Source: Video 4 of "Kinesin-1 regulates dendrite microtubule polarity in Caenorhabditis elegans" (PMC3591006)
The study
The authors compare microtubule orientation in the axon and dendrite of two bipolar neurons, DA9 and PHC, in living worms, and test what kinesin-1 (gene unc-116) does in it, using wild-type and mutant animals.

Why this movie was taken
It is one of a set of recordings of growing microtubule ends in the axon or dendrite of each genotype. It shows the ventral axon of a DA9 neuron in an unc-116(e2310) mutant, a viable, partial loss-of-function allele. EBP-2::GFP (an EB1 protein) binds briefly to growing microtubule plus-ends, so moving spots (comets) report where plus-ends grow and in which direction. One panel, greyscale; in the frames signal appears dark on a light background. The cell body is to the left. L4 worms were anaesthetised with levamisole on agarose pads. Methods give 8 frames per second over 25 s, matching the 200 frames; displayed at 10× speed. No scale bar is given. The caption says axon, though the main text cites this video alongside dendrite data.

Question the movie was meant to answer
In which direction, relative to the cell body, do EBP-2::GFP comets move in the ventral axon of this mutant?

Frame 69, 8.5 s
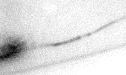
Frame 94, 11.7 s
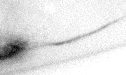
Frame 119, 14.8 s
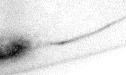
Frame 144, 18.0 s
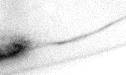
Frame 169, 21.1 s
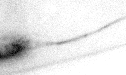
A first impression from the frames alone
The flickering mid-shaft EBP-2 spot lies close to where the leading plus-end stopped about ten seconds earlier. Seen in frames: the leading comet stops and dims at about 8.3-9.2 s. A spot appears in the mid-shaft at about 18-19 s and again at about 20-21.5 s without travelling. Measured by eye from the proximal patch, which cancels the neuron's drift, the stopping point and the later spot are at nearly the same distance (about one fifth of the image width each). The notes treat the two as unrelated. Inference: one microtubule end may have stayed at this position and tried to regrow, or the lattice here may hold a rescue or pause site (a bundle end, GTP-tubulin island or adherent organelle). With one stop and two flickers, chance is a real alternative.

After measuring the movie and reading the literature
Stationary growth-marker flashes near a stopped microtubule end
In one worm nerve fibre, a marker of growing microtubule ends flashed twice in place about nine seconds after a travelling end had stopped close by, but across five movies such flashes near stopping points were not reliably more common than chance would give, so a link between the two is unproven.

The test that the claim most needs came out weak: across all five movies, stationary flashes near comet stops were not clearly more common than chance. They followed 3 of 26 stops within 1.5 px (2.5 expected, p=0.45), 5 of 26 within 2.5 px (3.6 expected, p=0.29) and 9 of 26 within 3.5 px (4.7 expected, p=0.03 uncorrected). An earlier version gave 2 of 19 (p=0.75). The decisive experiment, labelled tubulin beside EBP-2, cannot be done from these files.

The observation itself holds. In this axon a bright microtubule plus-end grows away from the cell body and stops at about nine seconds. I traced the axon, built a kymograph and corrected drift from three references. The comet's furthest point lies at 83-84 px; two later flashes lie at 84.8-85.8 px. They share one site and lie 1-2.5 px beyond the furthest point, less than a comet width. They are the strongest transients after 12 s (z 12.1 and 9.8; next 4.2), compact, on the axon, about 1.2 s long, and unrelated to focus or brightness. They move 0.02-0.08 px per frame against 0.30 for the comet.

What was not seen is any physical link to the stopped end. Two flashes at one place are one coincidence: a random site would fall this close to the lead stop 4-7% of the time, and to any of four landmarks 13-21%. Only 1 of 3 stops in this movie has a flash nearby. The residue at the tip moves back about 2 px, and if that later position is taken as the stop, the match is lost at 2.5 px. Nearby shaft signal also falls, and a dip near 85 px is present in all time windows, leaving room for a fixed structure.

Inspected examples point the other way but are few: one wild-type axon spot lighting three times, and one spot near a stop and one near a birth site in a wild-type PHC dendrite. The mutant dendrite gave 0 of 9 at 2.5 px. No mutant effect can be claimed.

I therefore favour a brief, failed growth event at some microtubule end here, with the same end restarting as the main rival (about 30%). The source paper reports comet direction and frequency only. The nearest opened study, of DA9 itself, already describes largely static microtubules with rare growth. What is left is one site in one axon.

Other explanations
1. The same plus-end paused or was rescued near the stop and twice began growth that failed, about 30%. For: short gap in space and time; faint remnant 1 px distal after the second flash; one wild-type axon spot that relights stepwise distally (1 spot, 3 lightings). Against: retreat of the residue; pooled test; that wild-type spot was not tied to any scored comet stop.

2. A fixed site independent of this comet (end of a stable bundle, organelle contact, nucleation site), about 14%. For: a dip or step in shaft signal near 85 px in all time windows; one spot returning to a birth site in Video 3. Against: no marker; early windows have comets and a different exposure.

3. EBP-2 on a repaired lattice patch (GTP island), about 4%. For: non-travelling; known with spastin. Against: no damage or lattice marker.

4. Artefact (focus, illumination, aggregate, camera), about 2%. Against: checks.

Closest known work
Nearest opened: PMC5399302 (DA9 dynein study, passages opened). Same neuron and probe; microtubules very static, few comets, growth coupled to shrinkage in the dendrite. The passages read do not report stationary flickers near a stop; that is all that is left as new, as one site in one axon.
PMC4962100 (EB1 in SH-SY5Y axons, passages opened): rescue and catastrophe spatially uniform along axons, which fits the chance reading; no site-by-site recurrence in passages read.
PMC13229199 (passages opened): stationary EB1 puncta at spastin repair islands that promote rescue, in vitro and in PtK2 cells; different cause and system.
PMC10022682 (review, passages opened): GTP islands as rescue sites, creatable by kinesin-1 stepping; here kinesin-1 is reduced.
PMC3260198 (not opened, abstract opening only): islands of slowly hydrolysable GTP analogue promote rescue in vitro.

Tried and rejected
Came out against the link: pooled stop-to-flicker test, 2 of 19 (p=0.75), then 3 of 26 (p=0.45) and 5 of 26 (p=0.29) at 1.5 and 2.5 px; only 3.5 px gave p=0.03. Exact coincidence: not supported, 1-2.5 px distal. Focus or illumination flicker: rejected. Noise: rejected, z 12.1 and 9.8 against 4.2. Slow comet: rejected.
Could not be run: tubulin co-imaging; further neurons of this genotype's axon (one movie); the wild-type axon test (no comet stop scored in Video 1).
Limits: the first tracker missed the third comet of the main movie and the second found it; the shifted null ignores uneven spot density, and some scored transients in Videos 2, 3 and 5 are breaks in static bright features. Early patch tracking (frames 10-45) was captured by the departing comet. Some fits failed or hit bounds and were not used. My first draft leaned on hand-picked examples of site re-use in wild type; the pooled test does not bear them out.

